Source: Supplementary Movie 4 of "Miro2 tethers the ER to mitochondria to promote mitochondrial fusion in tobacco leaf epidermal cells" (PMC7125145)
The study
The authors transiently express fluorescent markers and GFP-tagged versions of the Arabidopsis GTPase Miro2 (normal, or with point mutations in both GTPase domains) in living tobacco leaf epidermal cells. They measure mitochondrial number, size, shape and speed, and use optical tweezers to test contact between mitochondria and the endoplasmic reticulum.

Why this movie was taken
It is the control for the movies of cells that also express a Miro2 construct. The cell here expresses only the mitochondrial inner membrane marker (an mCherry fusion according to the methods), with no added Miro2. It is a single panel, shown in greyscale; the bright objects are labelled mitochondria, and no other structure is labelled. Live spinning disc confocal imaging of a leaf sample 2 days after infiltration; no actin drug is mentioned for this movie. 100 frames at 5 frames per second, clock from 0 to 19.8 s. Scale bar 2 µm; the analysed region of each cell was 17.8 × 13.9 µm.

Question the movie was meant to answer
In cells with the marker alone, what do the mitochondria look like, and how, if at all, do they move over about 20 s?

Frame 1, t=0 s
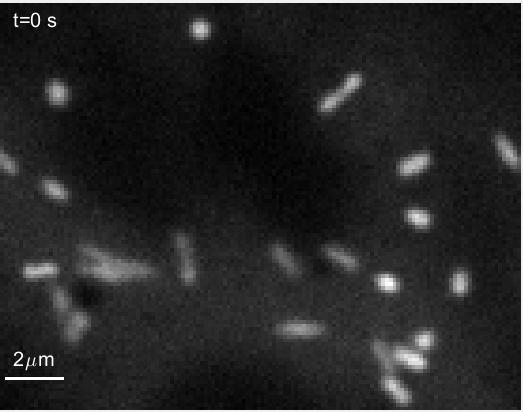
The mitochondria of this leaf epidermal cell form a scattered population of separate organelles rather than one connected network, which is typical of plant cells. Roughly twenty carry the inner membrane marker here, ranging from near-round bodies about 0.7 µm across to rods approaching 2 µm.

In such cells a large central vacuole presses the cytoplasm into a thin layer beneath the wall and into strands. The mitochondria-poor dark region in the middle is probably vacuole or out-of-focus cytoplasm, though neither is labelled. From other work, plant mitochondria travel mainly on actin driven by myosin XI, pausing and changing partners along the way, while the ER surrounds and contacts them. Miro GTPases sit on the outer membrane, and the study asks whether altering Miro2 changes mitochondrial form, motion and ER association. With no Miro2 construct added, this cell sets the baseline, its native Miro presumably still working.

Mitochondria lie singly or in small groups at varied angles. One rod near the upper right narrows midway, so it could be dividing or be two organelles end to end. The wide, dim body on the left is probably several mitochondria overlapping, some perhaps slightly out of focus or moving during exposure. A single frame cannot show which are travelling.

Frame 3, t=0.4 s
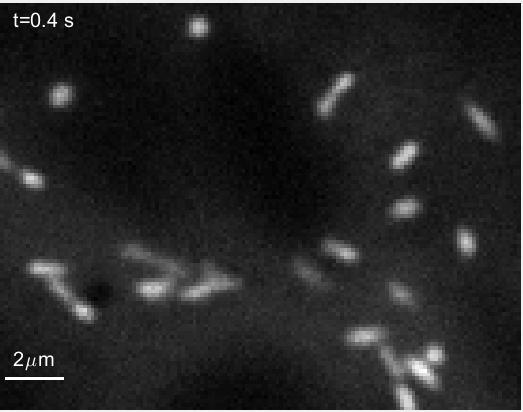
The mitochondria are already travelling, each at its own pace. The fastest, a rod along the lower cytoplasm, covers about 2.2 µm in two similar 0.2 s steps (roughly 5 to 6 µm/s). Two others at the right side move at about 3.5 µm/s in roughly the opposite sense to the lower-right cluster, while two round ones bordering the upper dark region barely shift. Steps this long and directed are far beyond diffusion and fit myosin XI transport on actin, which is known in plants. Some mitochondria may instead be carried by cytoplasm that myosins drag along. Differing directions and speeds among near neighbours argue against the whole sample drifting. The slow ones are probably paused or tethered.

The wide left body separates into several mitochondria moving rightward, supporting the earlier guess of overlap. The pinched rod bends at its waist, but its halves stay joined, so no division is seen. One mitochondrion to the right of centre dims, probably leaving the focal plane.

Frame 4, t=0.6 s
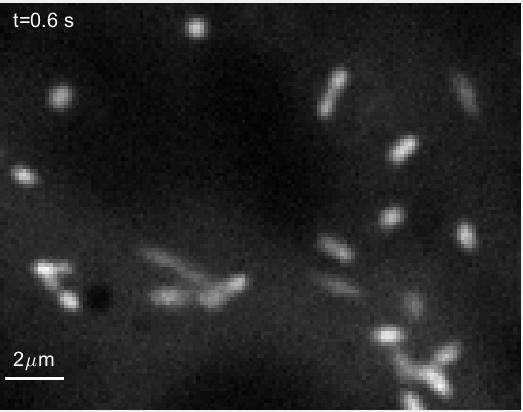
The mitochondria keep streaming in opposing directions, with fast and nearly stationary organelles side by side. In this 0.2 s the rod at the upper right edge and the faint rod above the lower cluster each shift about 1.1 µm (roughly 5.5 µm/s), the first up the cell's right side and the second toward the lower right. At lower left, one mitochondrion backs about 0.6 µm toward its neighbour while the group just beside it advances the other way. Opposing tracks this close fit separate actin cables of different polarity, though actin is not visible here. The two round mitochondria near the dark region still barely move.

Several mitochondria change outline as they go: the leading lower rod looks shorter and brighter, and a round one in the cluster now looks elongated. Tilting through the thin optical section probably explains this better than remodelling. The pinched rod swings more upright, still undivided. The cluster's mitochondria now meet in a Y, but overlap alone does not show fusion.

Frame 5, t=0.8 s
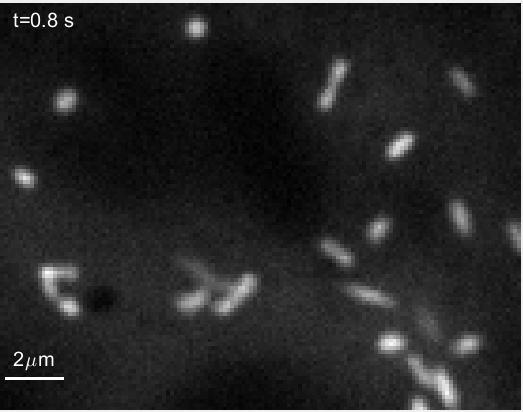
The mitochondria keep up directed transport, and the Y in the lower-right cluster comes apart: its upper arm slides about 0.7 µm away as a separate organelle. That contact was therefore passing overlap or touching, with no sign of lasting fusion. The other two still meet end to end.

Just above, the faint rod covers another 1.1 µm toward the lower right at an unchanged 5.5 µm/s and brightens, as if riding one track into focus; a dimmer mitochondrion ahead takes a similar course. Meanwhile, the rod at the upper right slows to about 2 µm/s. Such changes of pace fit myosin-driven runs with pauses, though drag, tethering or a vertical component could also contribute. Another mitochondrion enters at the right edge.

The leading rod in the lower middle looks long again, favouring tilt or overlap over remodelling. The pinched rod moves about 0.3 µm with its halves joined. Of the two round mitochondria by the dark region, one stays put while the other creeps about 0.2 µm.

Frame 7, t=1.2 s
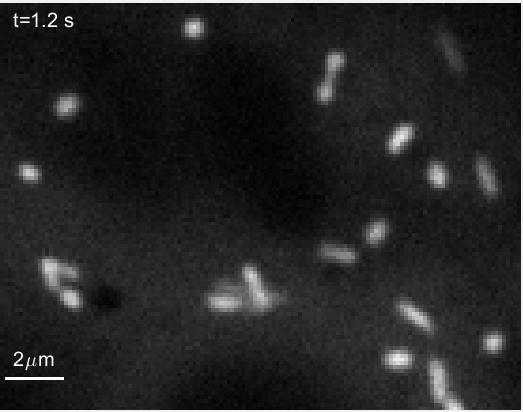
Individual mitochondria now switch pace within fractions of a second. The rod at the upper right, which had been slowing, almost stops (about 0.2 µm in 0.2 s), then jumps about 1 µm onward while fading, probably leaving focus. On the cell's right side, two mitochondria set out together at about 5.5 µm/s; the outer one keeps that speed while its neighbour drops to roughly 3 µm/s. Bulk flow alone would tend to carry such neighbours alike, so the difference favours separate motor engagement or tethering, though local flow could also vary.

The rod heading for the lower-right cluster also slows, from about 5 to 3.5 µm/s, and veers into the cluster's downward path, as if following a curved or joining actin cable. In the lower middle, the leading rod appears to pivot while advancing less than 1 µm, but a faint mitochondrion overlaps it.

The pinched rod's waist looks thinner and dimmer, yet its lobes stay joined and no farther apart: constriction is possible, division is not shown.

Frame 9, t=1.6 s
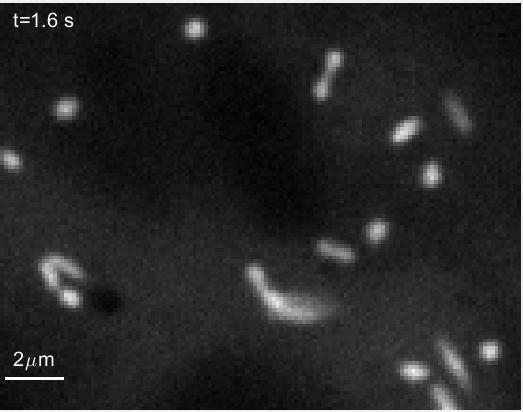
Fast mitochondria now run past paused ones, so even organelles in contact are not moving as a block. In the lower middle, the trailing mitochondrion moves about 2.6 µm in 0.4 s (roughly 6.5 µm/s), sliding across the rod ahead while that rod's upper end barely shifts. The crescent they form is most simply transient overlap, not fusion. The rod is therefore probably tethered or off the track its neighbour is using, though ER contact cannot be seen here.

On the right side, the outer mitochondrion holds about 6 µm/s along the course of the rod that has just left view, consistent with a shared actin cable, while nearby mitochondria shift only 0.2 to 0.3 µm. The rod joining the lower-right cluster speeds up again, from about 5 to 5.5 µm/s, and turns further down.

At lower left a hooked profile becomes clearer, either one bent mitochondrion or two touching ends. The pinched rod's lobes remain joined and equally spaced.

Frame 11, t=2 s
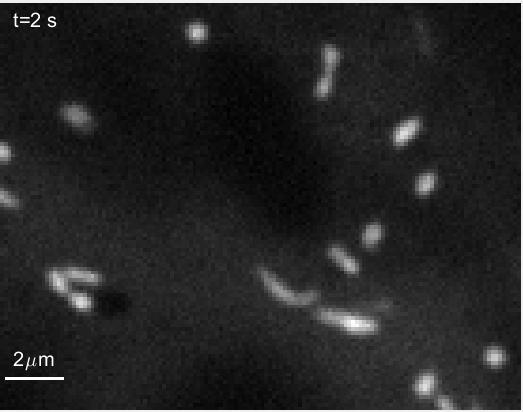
The crescent in the lower middle comes apart, confirming that passing overlap, not fusion, had joined its members. The front mitochondrion slides clear, its leading tip covering about 1 µm in 0.2 s and then less than half that, so it slows once past its neighbour. The rod left behind, which barely moved before, now extends its lower end by roughly 1 µm and bows, while its upper end stays put and the whole rod dims. A pull on one end with the other held would do this, but a second mitochondrion at its tip or a tilt into focus is also possible.

The outer mitochondrion on the right speeds up to about 7 µm/s as it fades from focus, and the lower-right rod streams out of view past a neighbour that hardly moves. At lower left, the hook briefly opens at its bend, so it is probably two mitochondria. A dark, unlabelled body drifts slowly along with them, perhaps another organelle sharing their local movement. The pinched rod tilts but remains joined.

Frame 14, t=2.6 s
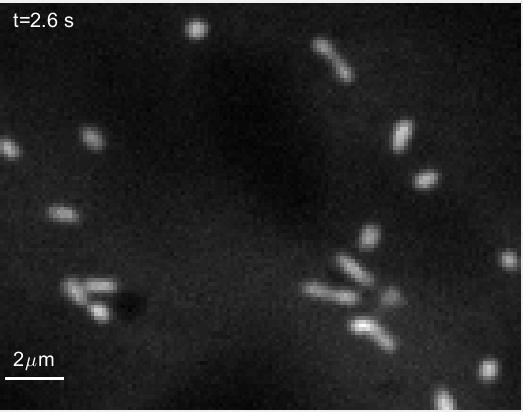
The lower-middle rod now lets go: its upper end, fixed a moment ago, jumps about 1 µm in 0.2 s, more than the front end moves, and the bowed organelle straightens. It then slows from about 3 to 1.5 µm/s beside its neighbours. A stretched mitochondrion losing a tether would do this, favouring the earlier pull-and-hold idea, though the anchor is unseen.

The pinched rod swings through roughly 50° with its lobes still about 1.15 µm apart and its waist less distinct by the end. Its halves turn as one unit, with no sign of progressive constriction.

At the left, a rod entering the view slows from about 4 to 3 µm/s, while the dim oval above it slows, then backs up about 0.3 µm, perhaps recoiling or changing track. The hooked group and dark body advance together at about 1 µm/s, so shared flow or linkage probably carries them. At lower right, a nearly paused mitochondrion sets off at about 2.5 µm/s, following the rod that left.

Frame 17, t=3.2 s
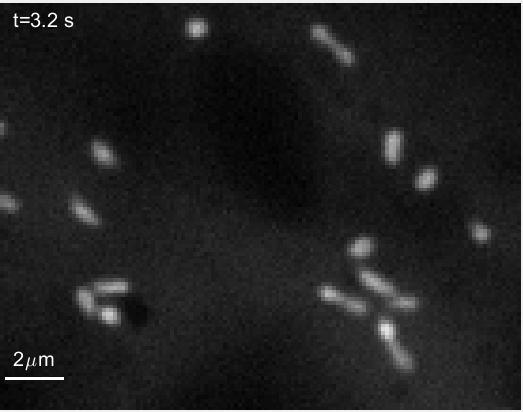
Mitochondrial transport here becomes mostly short, stop-and-go runs, many below 3 µm/s. In the lower-right cluster, a rod advances about 0.35 µm, stalls for 0.2 s, then steps nearly 0.6 µm and stops end to end with a neighbour that had just parked after gliding into focus. That contact looks like meeting, not fusion: both outlines remain distinct. Beside them, a bright-headed mitochondrion travels toward the lower right with its bright end trailing and its thinner arm leading, and the arm swings down by about 25°. The arm may be pulled from its tip, though two touching organelles or a tilt through the focal plane could look alike.

At the left, the incoming rod slows from about 2 to below 1 µm/s while the oval that had backed up resumes at about 2 µm/s. The hooked group stalls while the dark body creeps on, which weakens rigid linkage as the explanation for their shared drift. One mitochondrion on the right runs at 2 to 3 µm/s against the outgoing traffic, again suggesting cables of differing polarity.

The pinched rod shifts about 0.4 µm in one step, undivided.

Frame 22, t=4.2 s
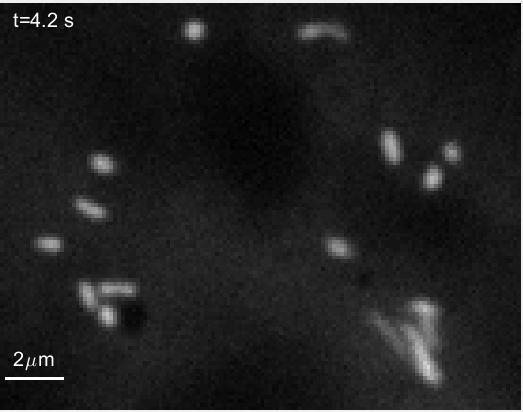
The lower-right mitochondria keep converging, and the end-to-end pair noted earlier proves to be another passing contact. One rod slides over its parked partner into a short, bright profile, then a dimmer arm emerges downward; two organelles overlapping explain this better than fusion. The bright head on the mitochondrion below evens out, so it was probably overlap or tilt. The rod to their left speeds up from about 1 to 2.5 µm/s into the same downward path, dimming.

On the cell's right side, the mitochondrion running against the outgoing traffic nearly pauses, then surges to about 4.5 µm/s, briefly smeared along its path by the exposure. The oval above the cluster waits 0.6 s, then also leaves, heading left at about 3 µm/s.

At the left, one rod jerks back about 0.65 µm, then creeps forward at about 1 µm/s, like recoil after losing a grip. The hooked group stays nearly still, a gap supporting separate organelles. The pinched rod rotates and bows but stays continuous, weakening the case for division.

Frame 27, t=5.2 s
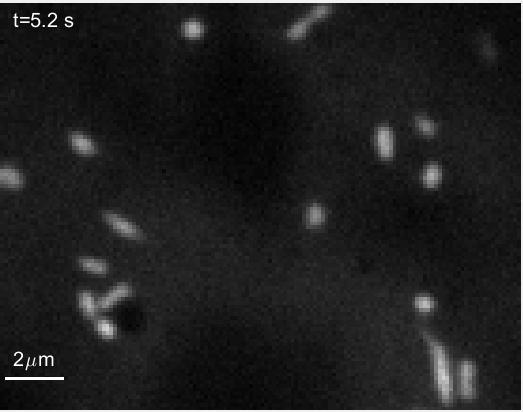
The lower-right gathering breaks up: within 0.2 s the short bright profile splits into a parked mitochondrion and a separate rod below it, confirming overlap rather than fusion. That rod speeds up from about 1 to 2.5 µm/s, while the faint rod to the left slips past the long one and leaves view. The long mitochondrion advances under 1 µm and trails a tapering tail, perhaps drag or tilt.

At the left, two close neighbours that had barely moved part in opposite directions. The oval reverses at up to 3.5 µm/s as the rod below runs at 2.5 to 3 µm/s the other way, best explained by separate cables or local switches of track.

In the hooked group, one rod swings up about 60° around its inner end, then partly back, while its partners and the dark body stay put. Its inner end is probably tethered while the free end is pulled or buffeted.

The pinched rod straightens, still joined.

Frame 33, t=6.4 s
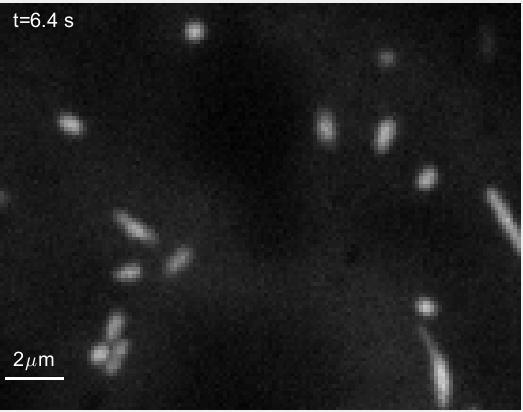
The hooked group rearranges as separate mitochondria. Two rods briefly line up like one bent organelle, then the outer one swings round and slides past its neighbour at about 3 µm/s, so no fusion is seen and any tether at its inner end was temporary. The dark body sets off the same way at 3 to 4 µm/s and runs out of view, while the small round mitochondrion that lay beside it shifts at only about 1.3 µm/s. Local flow or a shared track could set the direction, but speeds this unequal argue against rigid linkage.

Above them, the rod entering at the left accelerates to nearly 7 µm/s, then brakes to about 2 µm/s. The rod ahead slows and turns by roughly a right angle, perhaps changing cables.

Near the centre, a round mitochondrion travels 3 µm up the cell in two bursts around a near-pause, while a rod close by only tilts; separate motor engagement explains this better than bulk flow.

At lower right, the tapering tail persists with almost no advance, making drag less likely than a held thin end or tilt. A rod over 2 µm long enters at the right edge, and the pinched rod leaves view undivided.

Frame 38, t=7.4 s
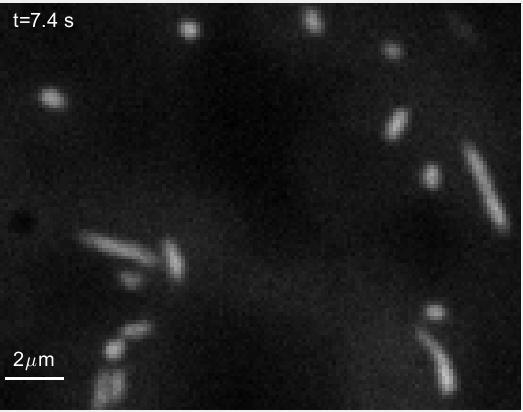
The mitochondria still mix fast runs and pauses, and contacts remain passing ones. A rod-like profile nearly 3 µm long enters at the left and peaks at about 6 µm/s. A second dark body enters with it but drifts at only 0.5 to 1 µm/s and falls well behind, so shared flow alone cannot explain the run. Travel during each exposure could add about 1 µm to this profile, so one rod or a tandem pair nearer 2 µm long would look the same. As its tip nears the rod ahead, that rod turns about 35°, perhaps nudged or switching track.

Another rod runs down at 4.5 to 6 µm/s, briefly touches the hooked group and passes on without fusing. One of the group's rods sets off beside it, and the two head out of view side by side. The group's upper rod swings about 50° yet stays beside the round mitochondrion, so they may be linked.

Right of the dark region, one mitochondrion climbs at about 4 µm/s then slows, while its neighbour shifts only 0.5 µm in the whole second.

At lower right, the tapered mitochondrion's free end springs back about 0.5 µm with its thin end fixed, favouring a tether under tension, though tilt remains possible.

The slower rod at the right edge, about 3 µm long with little smearing, exceeds the size range I first gave.

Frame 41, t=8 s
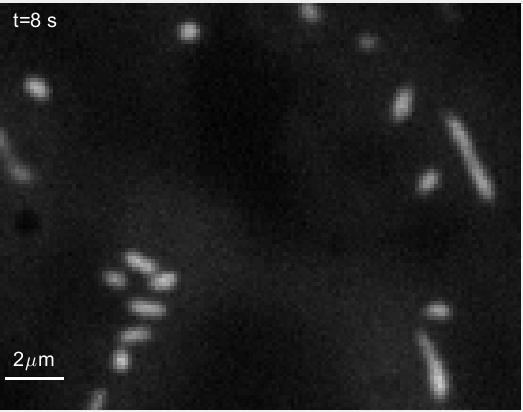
Traffic on the left side jams: the fast rod-like profile brakes and resolves within 0.2 s into two mitochondria that together span about 2 µm. A tandem pair is the simplest reading. At about 6 µm/s each organelle would travel about 1 µm during an exposure, enough to hide the junction and lengthen the profile as seen, so no division is needed, though fission is not excluded. The front member stalls at about 1.5 µm/s while the rear closes in, and the pair then kinks at the contact.

The rod ahead leaves downward at nearly 5 µm/s, slows to 2 to 3 µm/s and rotates over 100°, settling beside the hooked group. A change of cable or a dragging end could turn it so. The dim round mitochondrion backs about 0.5 µm against this traffic, and the second dark body hardly moves, so bulk flow is a poor explanation. Behind the jam, another mitochondrion begins to enter at the left edge.

The hooked group's rod and round partner keep their spacing as they swing, still suggesting linkage. At lower right, the tapered mitochondrion straightens around its fixed thin end, further supporting a tether. On the right, a truly long rod glides steadily along its own axis at about 2 µm/s.

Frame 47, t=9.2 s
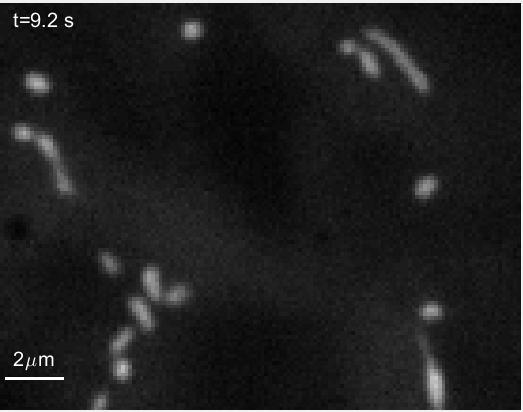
The long rod on the cell's right side now shows sustained transport of a mitochondrion about 3 µm long: it speeds up from about 2 to between 3 and 4.5 µm/s and holds that pace for over a second. It slides lengthwise, turns about 20° and bends its leading end, as if following a curved actin cable. It overtakes a smaller mitochondrion on a similar course that averages only 1.5 µm/s in spurts, while another nearby shifts just 0.2 µm. Length alone evidently does not set speed; motor engagement or tethering probably matters more.

At the left, the new arrival feeds in slowly behind the jam, at about 0.7 and then 2 µm/s, while the dark body drifts slightly backward. It is either one beaded mitochondrion about 3 µm long or a bent rod followed by a round partner: a clear notch sets off its rear lobe. In elongated plant mitochondria, such beading often precedes division (PMC4585081), but tandem travel would look the same. Ahead, the jammed pair stays put, its front member dimming and swinging until the two form an L, still touching end to end.

The hooked group mostly pivots in place into a near end-to-end file with the rod that joined it, perhaps aligning along a shared cable, without merging. The tapered mitochondrion's thin end stays fixed but fades, consistent with either a tether or tilt.

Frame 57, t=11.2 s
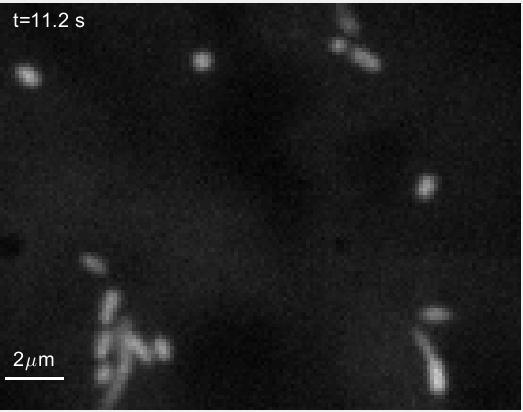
The beaded arrival at the left straightens into one smooth, continuous profile as it runs. It looks about 3.5 µm long at full speed, when smearing both lengthens it and could hide its rear notch, and about 3 µm long when it slows near 10 s, with only a faint notch at most. That favours one long mitochondrion, though a closely following partner is not excluded. Its leading end surges at about 6.5 µm/s, slows to below 3, then swings steeply downward, the body curving behind as if changing to another actin cable. It threads between the hooked group and the jammed pair, its tail still doing 4 to 5 µm/s, and its front begins to leave view without visibly fusing. The pair shifts aside by up to half a micrometre while others barely move, so its members were perhaps nudged, but are not swept along. A clear gap opens between the two, confirming that they are separate organelles.

On the right side, the other long rod drops to about 1 µm/s, surges to about 4, then nearly stalls while partly out of view, ending its sustained run. The round mitochondrion near the dark region rests for a second, then advances about 1 µm. The tapered mitochondrion's thin end reappears, making refocusing likelier for its earlier fading.

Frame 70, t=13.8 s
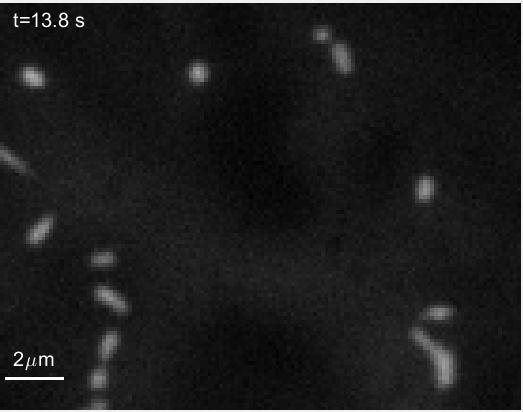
A round mitochondrion now separates from the tail of the long rod, the nearest thing to a division so far. As the rod's rear slows beside the hooked group, a round body about 0.6 µm across stands apart behind it with a dim gap, then slips past its round neighbour to below it at about 1 µm/s while the rod's rear stays parked before leaving view. It matches the notched rear lobe seen as the rod arrived. Fission at that neck would explain this, but so would a tandem partner parting; the gap opens amid overlapping organelles, so neither is proved.

Otherwise the mitochondria mostly hold position. The pair on the group's right sets off downward together at roughly 2 µm/s soon after the rod passed, perhaps joining the same track, leaving a single file of separate members. The rod second from the top rotates about 75° with almost no net travel, as expected for a loosely held organelle without sustained pulling.

At lower right, the tapered mitochondrion's thin end stays within about 0.2 µm while its body bends into an elbow, strengthening the tether reading. The neighbour above swings up about 50° and back, pivoting near that same end; a shared anchor, perhaps ER or actin, is a guess.

At the left, a mitochondrion enters at about 3.5 µm/s, then turns nearly a right angle and backs about 0.7 µm, while a second follows. The second dark body drifts out of view the other way.

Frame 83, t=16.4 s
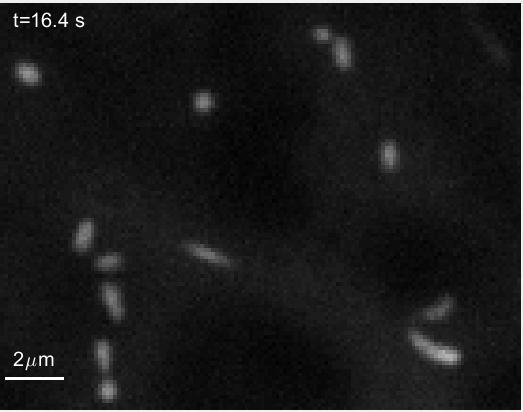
One mitochondrion makes the only long-distance run here, in a clear run-pause-run pattern. The second arrival at the left covers 1.8 to 2 µm per 0.4 s (about 5 µm/s), passes the mitochondrion that entered before it without fusing, slows and nearly stops from about 15.2 to 15.6 s, then resumes at 3 to 4 µm/s. It restarts along nearly the same line, as if losing and regaining drive on one actin cable; a dim band along its course may be a cytoplasmic strand. The organelle it passes creeps only about 1.5 µm overall, so their motion is not shared flow.

At lower right, the tapered mitochondrion's body swings up by about 45° within 0.8 s, its elbow opening into a crescent, then sags slightly and holds. Its thin end stays within about 0.2 µm, further supporting a tether there.

Elsewhere, the right-hand mitochondrion jumps about 1.2 µm, then wanders, and the round one by the dark region moves about 1 µm. The file at lower left jostles but stays separate.

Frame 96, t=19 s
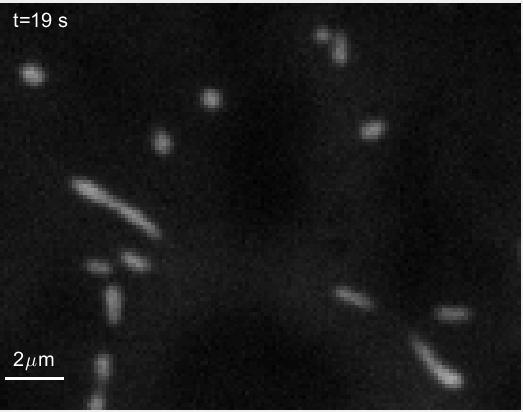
One route across the cytoplasm carries successive mitochondria, which is the best evidence here for a persistent transport track. The earlier runner accelerates from about 3 to 5.5 µm/s, halts within 0.6 s just short of the tapered mitochondrion, then backs about 0.3 µm. Behind it, a smooth rod over 3.5 µm long enters at the left at about 5 µm/s and slides along nearly the same line. It slows to about 3, then below 1 µm/s, so stops occur at different points along the route, perhaps as motors detach or tethers engage.

As the rod approached, the file's top member swung roughly 80° and slipped past its neighbour. It turned while still well ahead of the tip, making local drag or the shared track likelier than a nudge.

A new mitochondrion drops in from above at about 6 µm/s, braking to 2.5, between two round ones that barely move.

The tapered mitochondrion's body sags about 20° around its fixed thin end. Its neighbour's inner end draws slightly away, weakening my shared-anchor guess.

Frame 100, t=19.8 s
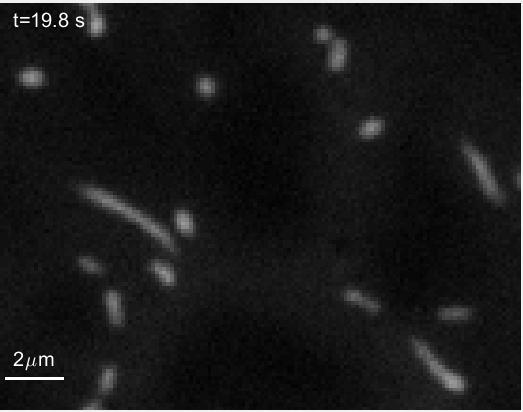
The baseline holds to the end: transport restarts on one organelle while another brakes beside it. The long mitochondrion stays parked for 0.6 s, then slides about 0.7 µm lengthwise within 0.2 s (over 3 µm/s) and bows slightly, as expected if motors re-engage along the same track. The mitochondrion descending from above peaks at about 5 µm/s, then slows to about 2.5 µm/s as it comes alongside that rod's tip; a gap remains, so no fusion is seen. The former top member of the file moves off in the rod's direction before the rod restarts, so the rod did not push it.

On the right, a rod appearing about 2 µm long, partly stretched by its own motion, enters and climbs steadily at about 5 µm/s, while the halted runner and the upper right pair shift only slightly. The tapered mitochondrion's thin end remains fixed.

Over 20 s, these mitochondria were mostly discrete rods and round bodies moving in independent stop-and-go runs, probably actomyosin-driven, with long pauses between. No fusion was seen, and the round body that parted from a long rod near 11.4 s is the only plausible division.

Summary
Mitochondria in this leaf epidermal cell are separate organelles moving through what is probably a thin cytoplasmic layer around the vacuole. In other plant work, such movement depends on myosin XI and actin; neither is visible here. Whether the motors pull mitochondria directly or drive streaming that carries them is debated (PMC4591342, PMC13680970). At 0 s about twenty mitochondria, round or rod-shaped, lie in focus. By 0.4 s some run at 5 to 6 µm/s while close neighbours barely move. Opposing tracks and abrupt changes of pace (0.6 to 1.6 s) argue against sample drift or uniform bulk flow, though local flow may contribute. Apparent joins, such as the crescent at 1.6 s and the Y at 0.6 s, came apart within a second. A pinched rod stayed undivided until it left view by 6.4 s. From about 5 s one tapered mitochondrion pivoted around its thin end, suggesting a tether. Rods about 3 µm or longer slid lengthwise at 8 to 11 s and again from 17 s. A round body parted from the rear of one of them near 11.4 s. Activity fell: steps above 3 µm/s made up about 15% in the first 4 s but only 3 to 6% after 12 s.

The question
With the marker alone, mitochondria are mostly discrete round bodies and short rods, about 0.6 to 2 µm long, with a few smooth rods of 3 to 3.5 µm (9.2, 10 and 19 s). They move individually: fast runs, mostly 3 to 6 µm/s and peaking near 7, alternate with pauses, reversals and pivoting. Runs are the minority. Roughly 70% of tracked 0.2 s steps are below 1 µm/s and about 10% exceed 3 µm/s, so most mitochondria at any moment are nearly still. No fusion is seen. Two profiles came apart: one at 7.6 s is explained by a tandem pair smeared by its own motion, while the one near 11.4 s could be fission or a parting partner. The movie answers the question clearly for this cell. It gives no population averages, cannot identify the motor or tether, and shows no effect of Miro2 without the companion movies. Organelles leaving focus, bleaching and motion smear also limit counts and apparent shape.

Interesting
First, the tapered mitochondrion's thin end shifts only about 0.5 µm between 5.2 and 19.8 s while its body swings. This could be a point anchor, perhaps to ER; in Arabidopsis, ER contacts can stretch mitochondria into thin ends (PMC4585081). I am fairly confident it pivots, but unsure of the anchor, since tilt could contribute. Co-imaging ER and actin, then tugging with optical tweezers, would test it.

Second, successive mitochondria follow nearly the same route (15 to 19.8 s) but stop at different points. A persistent actin cable with local detachment or tethering is likely but unproven. Imaging Lifeact alongside mitochondria, with latrunculin B or dominant-negative myosin XI tails, would test it.

Third, the long rods travelled as fast as many short ones (up to about 4 µm/s at 9 s, about 6.5 µm/s near 9.4 s, about 5 µm/s at 17.5 s), so length may not limit speed. Confidence is low, with so few rods and motion smear lengthening fast ones. Tracking speed against length across many cells, with shorter exposures and volumetric imaging, would test it.

